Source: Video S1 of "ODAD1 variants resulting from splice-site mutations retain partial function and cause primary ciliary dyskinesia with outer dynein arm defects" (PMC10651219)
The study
The authors examine a 12-year-old girl with primary ciliary dyskinesia, an inherited disorder of motile cilia, who carries two different splice-site mutations in ODAD1 (c.71-2A>C and c.598-2A>C). ODAD1 encodes a part of the complex that docks outer dynein arms, which are motor structures, onto ciliary microtubules. They study her transcripts, proteins and cilia alongside people without the disease.

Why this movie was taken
It belongs to a set of high-speed recordings of ciliary activity, one from a control and two from the patient. By file number this is the control; no label in the frames confirms it. Respiratory epithelial cells were brushed from a segmental bronchus, suspended in medium prewarmed to 37°C, and recorded at 120 frames per second on an inverted microscope. The image is a single greyscale panel with no fluorescent marker. Cilia are followed along the cell edge. The file has 240 frames; the playback speed relative to real time is not stated, and there is no clock or scale bar.

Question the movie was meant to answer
How do the cilia on control airway cells move, as a reference for the patient's cells?

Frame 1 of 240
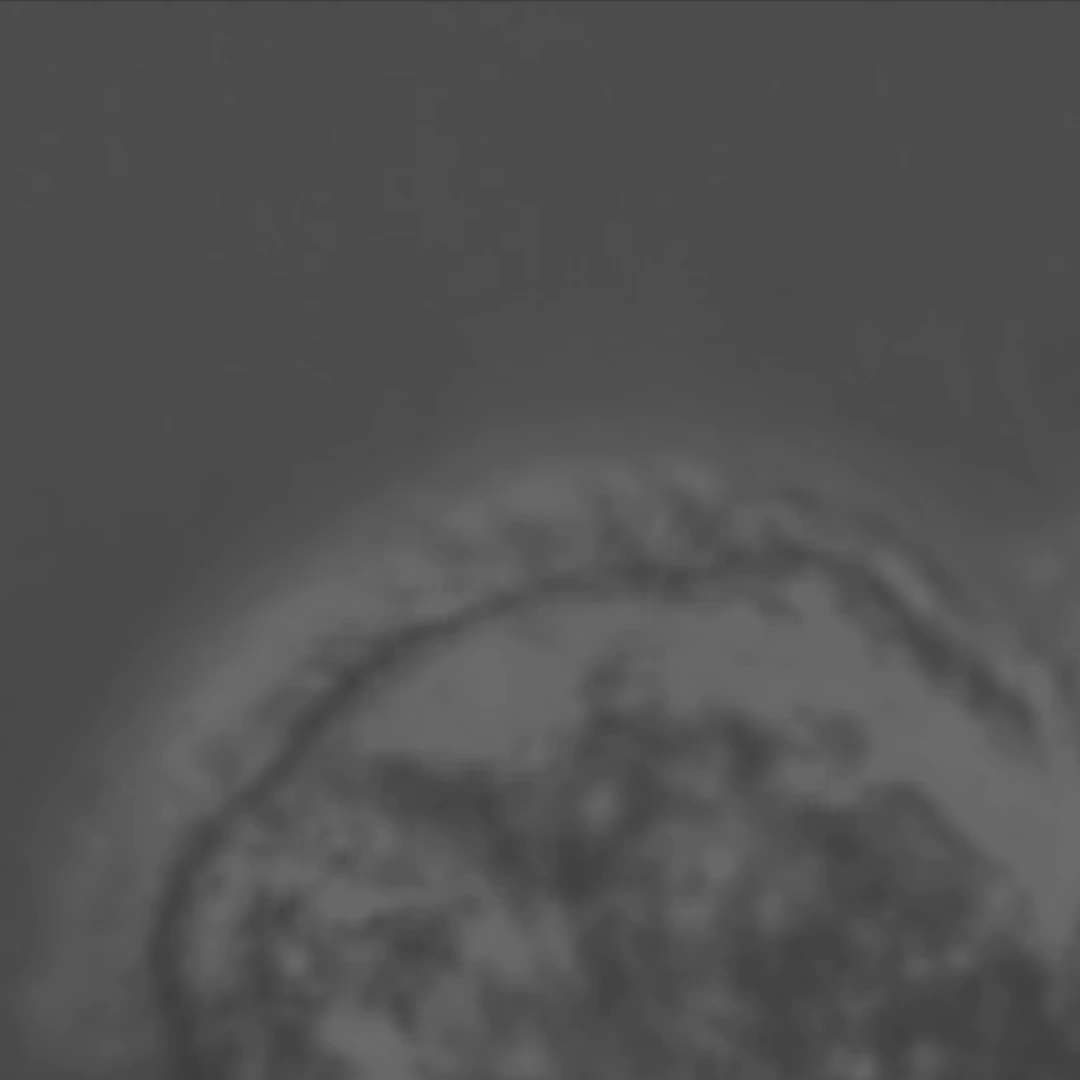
These are ciliated cells brushed from a bronchus, and the cluster has its apical surface turned outward into the warm medium. The dark curved line is probably the apical border, where basal bodies anchor the cilia. Beneath it lies a paler, smoother zone of apical cytoplasm, with granular, organelle-rich material deeper in the cells. Contrast here comes from refraction, so individual proteins cannot be seen.

Each motile cilium is known to contain a ring of nine microtubule doublets around a central pair. Outer dynein arms, held on the doublets by the docking complex that includes ODAD1, use ATP to slide neighbouring doublets. Linkages within the axoneme turn that sliding into bending, which gives a fast effective stroke and a curled recovery stroke. Coordinated across many cilia, this moves mucus. Outer arms supply much of the power and speed, so this presumed control shows what intact docking should allow.

At this instant the cilia form a continuous fringe outside the border. Short slanted streaks at the crown and a band lying along the far shoulder suggest shafts or bundles caught at different angles, while the opposite flank is a diffuse haze. That haze could be beating blurred during exposure, or overlapping, defocused cilia. One frame cannot establish motion, so later frames must test it.

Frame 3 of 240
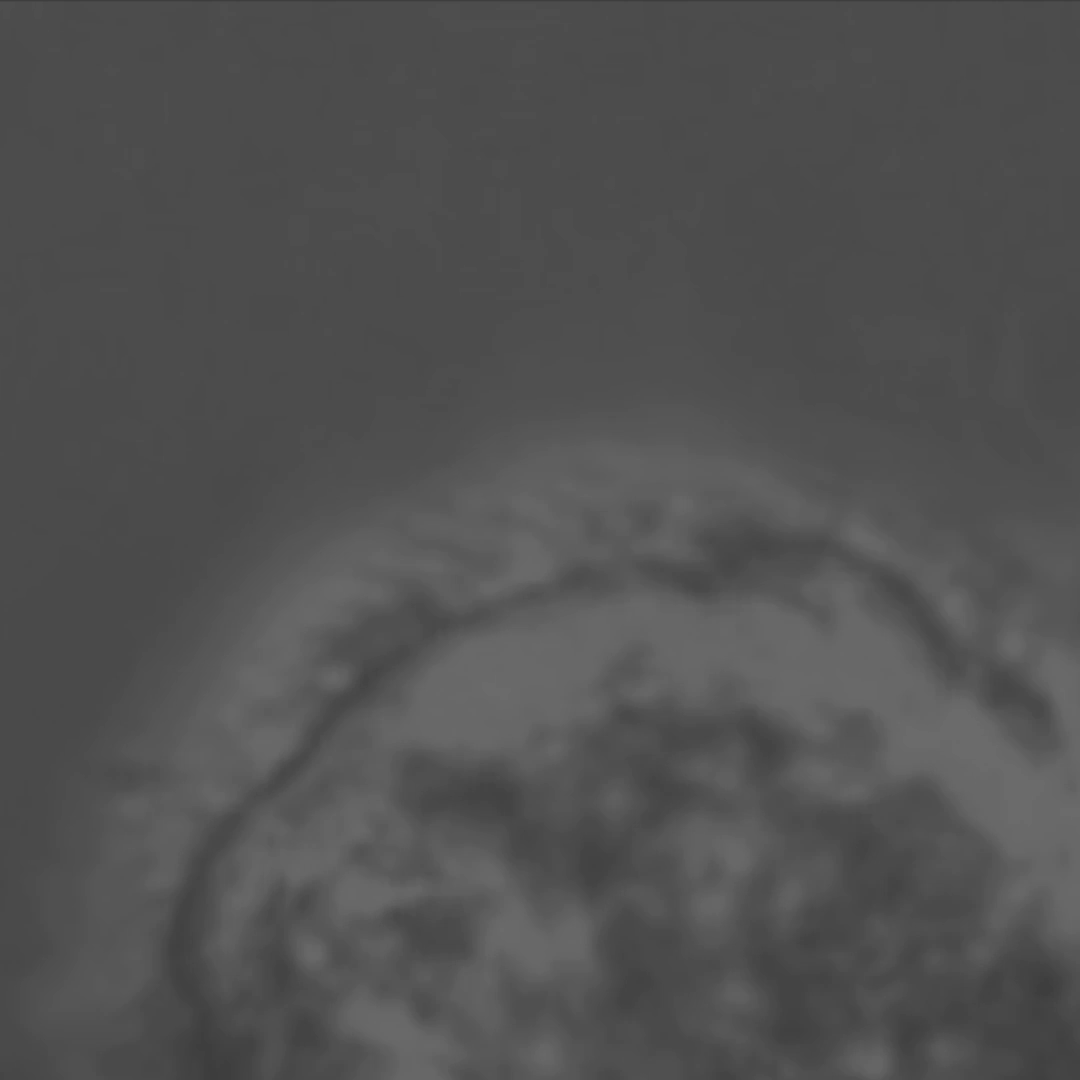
The cilia are moving: the fringe reorganises within two frame steps, by more than the cell body's displacement can explain. On the far shoulder, the band lying along the border breaks up into short, separate spots. On the opposite flank, fine streaks and a dark patch against the border emerge from what was haze, so at least part of that haze was probably cilia in motion. Dynein-driven bending best explains such a rapid change of posture, because passive drift should carry the fringe along largely intact.

If each file frame is one camera frame, this spans about 17 ms, roughly a fifth of a cycle at the 10–15 Hz typical of healthy airway cilia near 37°C. Neither stroke phase nor direction can be assigned yet.

The border and deeper granules shift together toward the far shoulder in both steps, so the cluster moves nearly as one body. Reaction to ciliary thrust could rock this freely suspended tissue, but flow or stage drift could also do so.

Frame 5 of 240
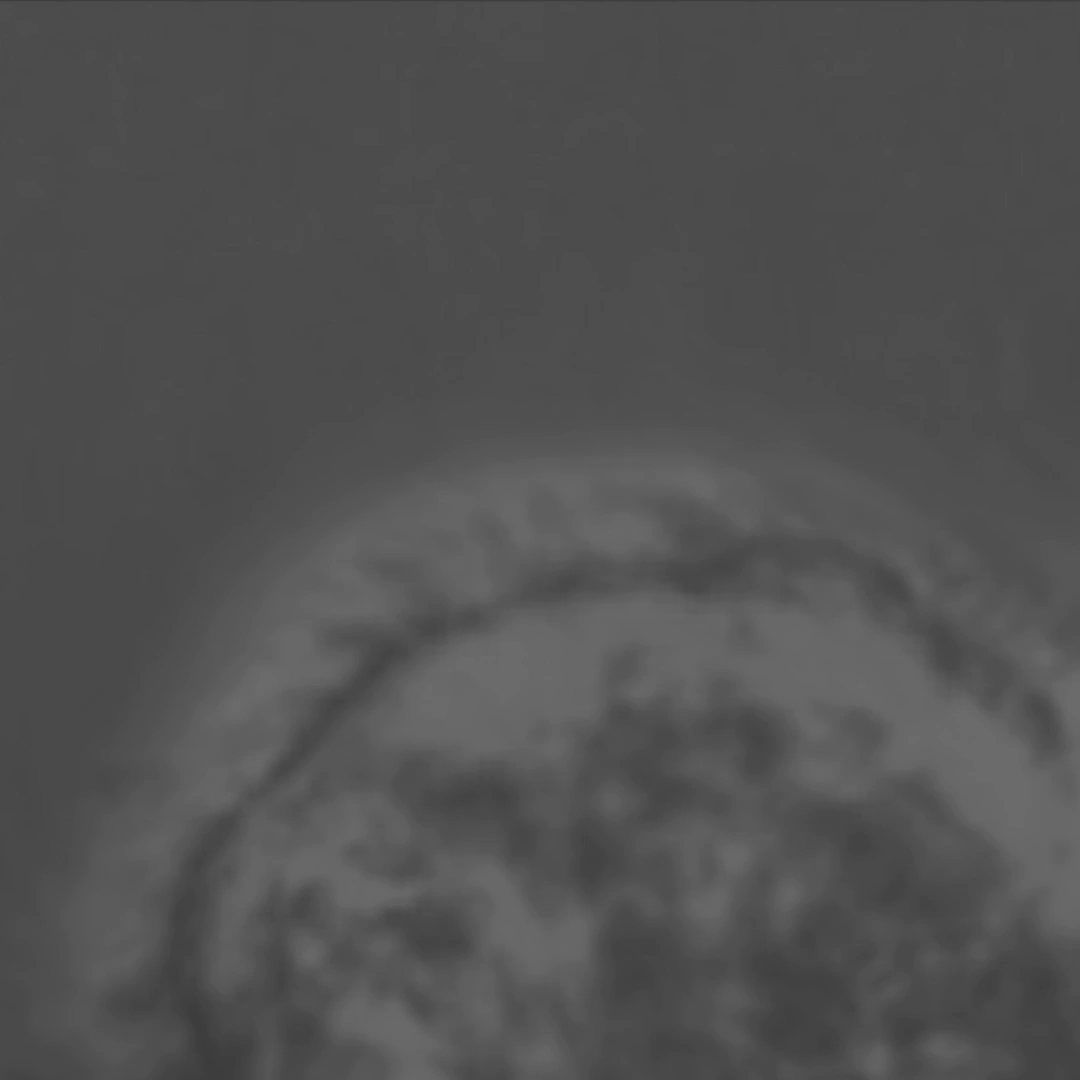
The cilia on the crown and adjoining flank are probably swinging from a low, inclined posture toward a more upright one. The shallow streaks, whose outer ends pointed toward the near flank, give way over two steps to shorter, steeper, roughly evenly spaced ones, and the dark patch against the border there opens into separate streaks. If these are the same shafts, their tips are moving toward the far shoulder. Streak orientation alone cannot tell an effective stroke from the end of a recovery stroke, and I cannot follow one cilium throughout.

The even spacing could mark bundles at staggered phases, an early hint of metachronal coordination; overlap of cilia in depth could also produce it. On the far shoulder the bright spots fade and the border looks thicker and beaded, so cilia there may be in another phase.

The deeper granules hardly move now, so the earlier whole-cluster shift has paused. This strengthens the case that the fringe's changes come from ciliary bending rather than drift.

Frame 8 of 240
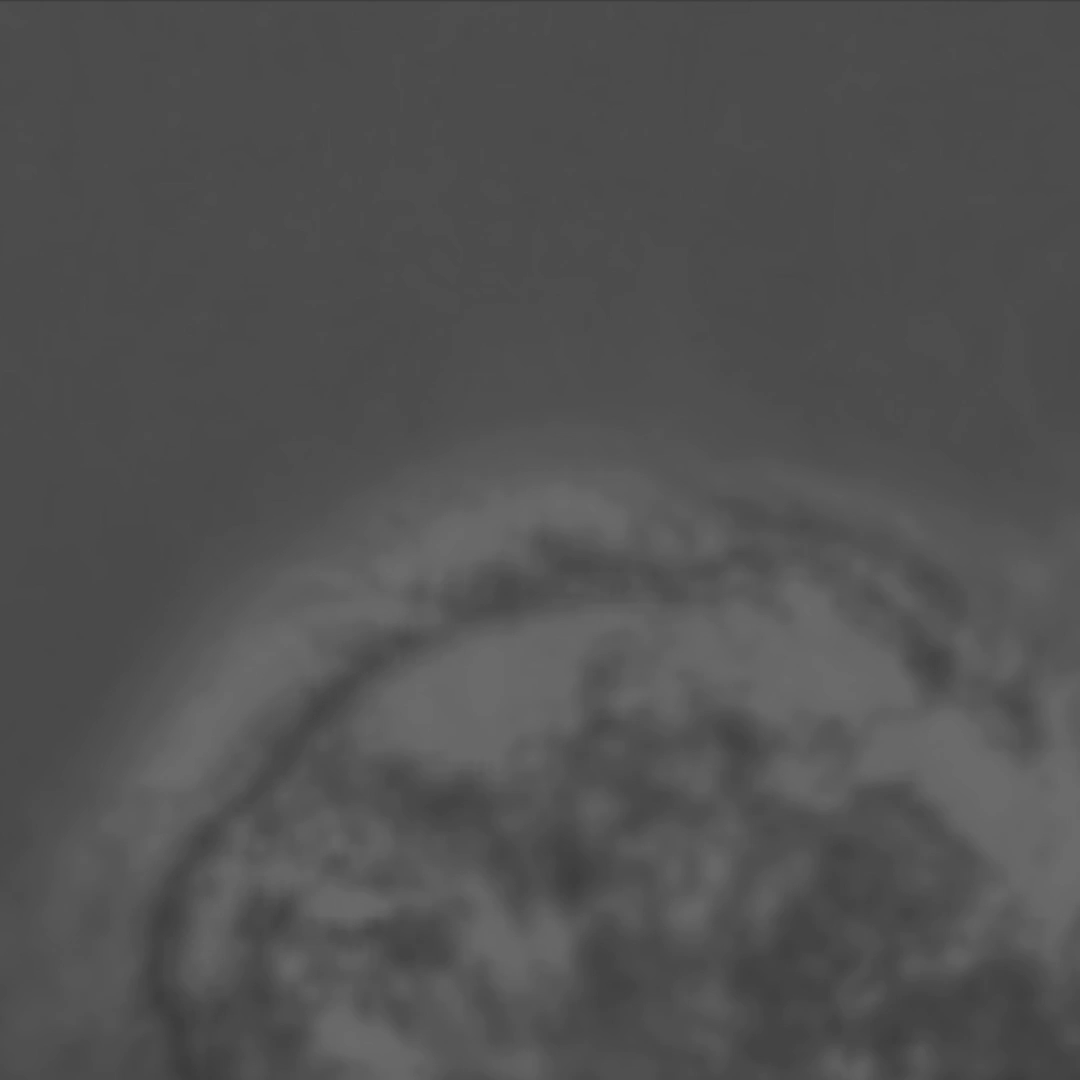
The cilia on the far shoulder have probably swung down over the surface, while those on the near flank enter a different phase. Long streaks appear along the shoulder, then form a curved band standing off the border, as expected of shafts bent over together. On the flank, the separate streaks smooth into a pale layer, while dark, crowded texture builds at the crown. This front of change seems to pass from flank to crown. Neighbouring cilia bending in sequence, a metachronal wave, would produce that, but so would separate groups of cilia that happen to be at different points of their own cycles, and one passage cannot separate the two. The shoulder band resembles the opening posture, but one resemblance does not establish a beat period.

The border and granules now shift together toward the near flank, reversing the earlier displacement. That back-and-forth argues against steady drift and favours recoil from ciliary thrust: tips sweeping toward the far shoulder would push the tissue the opposite way. Which swing is the effective stroke remains unsettled.

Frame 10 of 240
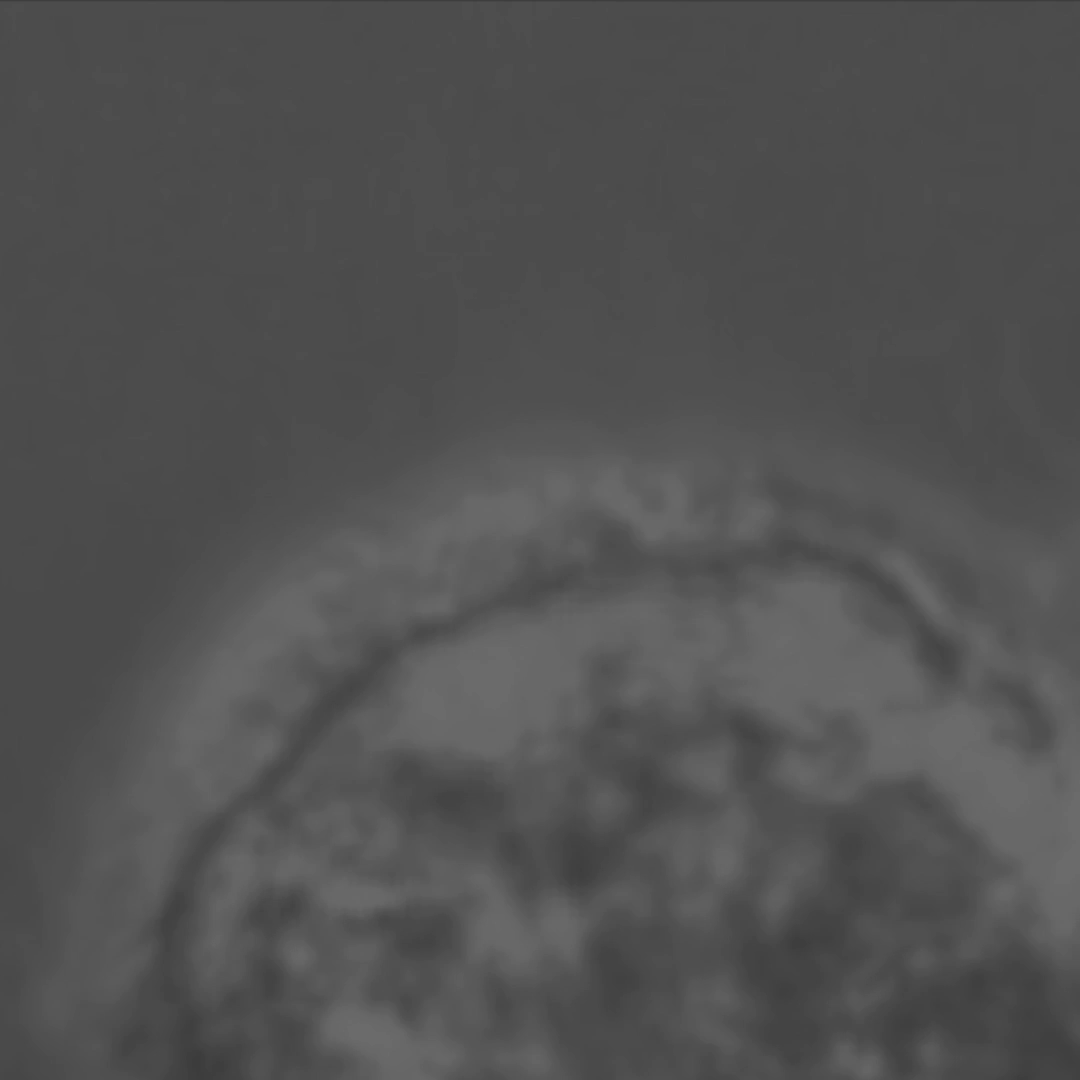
The cilia on the crown leave their crowded phase while those on the far shoulder are still bent over, so neighbouring regions are at different points of the beat. The dark, crowded texture clears first from the flank side of the crown, leaving a thin border, and its remaining patch lies nearer the far shoulder. This could be cilia bending in sequence, but a single passage does not show that flank, crown and shoulder are linked. Short streaks and spots briefly appear outside the flank and then blur into mottled haze, probably because those cilia have entered a faster or more overlapping phase.

On the far shoulder, the outer band separates from a now sharper border and then fades. Probably those shafts, still bent over the surface, are beginning to disperse into their next posture, though a focus change could contribute.

The tissue swings back toward the far shoulder in the second step, recovering about half of its earlier displacement. This further reversal favours rocking by ciliary forces. The near-flank fringe most resembles its state eight frames earlier and the far-shoulder fringe its state nine frames earlier, which hints at beats near 13–15 Hz if file frames are camera frames, and perhaps at different rates in the two regions; one recurrence cannot establish either.

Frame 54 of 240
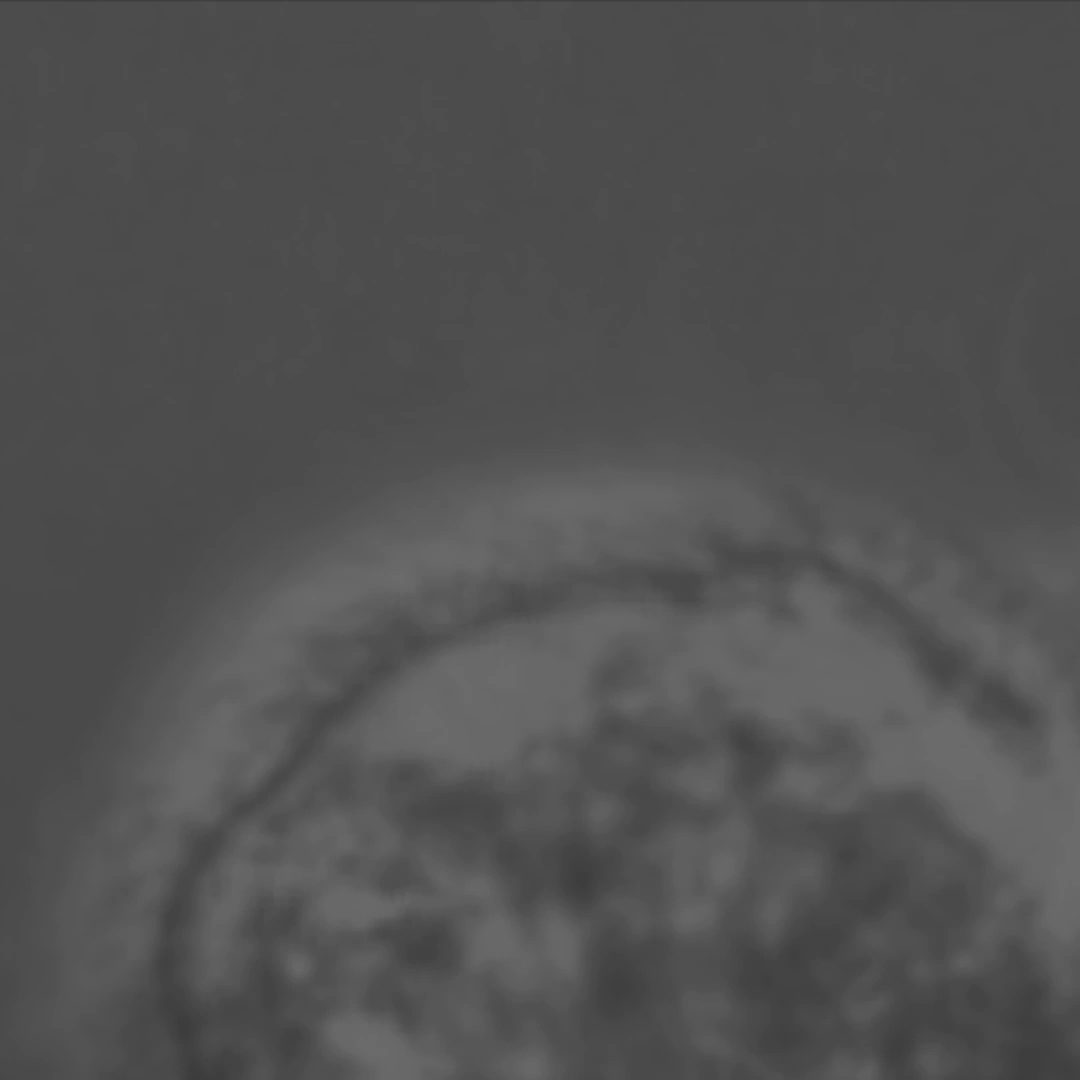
The cilia keep up a repeating beat, but different stretches of the border run at different rates. Over the movie so far, near-flank cilia repeat about every eight frames, rising to about 15–16 Hz farther down that flank if file frames are camera frames. The far shoulder repeats about every ten frames, near 12 Hz, and part of the crown is slower still, near 10 Hz. These rates sit in or close to the range known for healthy airway cilia near 37°C. An apparent nine-frame cycle for the whole fringe is only an average of these.

The crown darkens and clears, the outer band then lifts off the far shoulder, and the flank darkens again. That order looks like one wave crossing the tissue, yet the flank has gained about one whole beat on the shoulder since the start, so the two cannot be phase-locked. Coordination is therefore probably local, perhaps within single cells or neighbouring ones; in the zebrafish nose, patches of differing beat frequency likewise limit synchrony to short distances [PMC9940908].

The border and granules keep nearly the same place and arrangement as at frame 10, so the tissue rocks without appreciable net drift. I see no persistently still stretch of fringe. Sustained beating fits working outer arms but does not show them directly, and the effective stroke's direction remains unsettled.

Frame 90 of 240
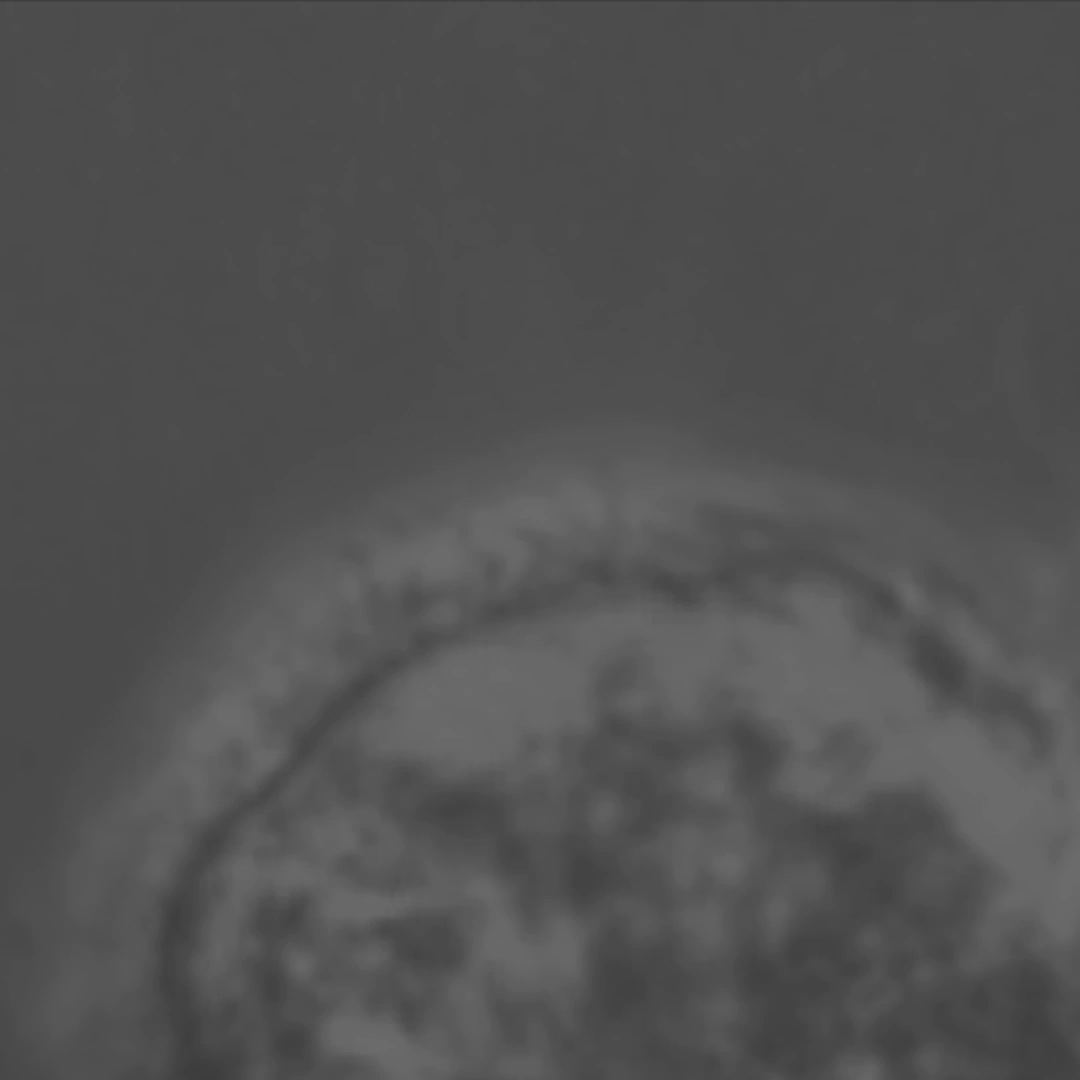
The cilia are still beating, with the same range of postures and no loss of activity along the border. On the near flank and crown, shafts lie at a shallow slant with their outer ends toward the near flank, then break up into mottled, overlapping texture. Long streaks next bend over the far shoulder as dark texture re-forms at the crown, so neighbouring regions are again out of phase.

The regions keep their separate rates, which explains why no single cycle fits the whole fringe. After nine frames the far shoulder has not quite come round, and part of the crown needs about twelve frames to return to its earlier state, while the near flank still repeats about every eight. Cells with different beat rates, some of them overlapping in depth at the crown, explain this better than cycle-to-cycle variation in one shared rhythm.

The tissue itself rocks strongly in this interval, moving up and down by as much as one-fifth of the fringe's height at about the rate of the cilia, with border and granules largely moving together. The fringe still changes posture once that motion is allowed for, so ciliary bending and tissue rocking are both present, and thrust from the beating is probably what rocks the cells. Sustained beating implies a continuing ATP supply, though this movie does not measure it.

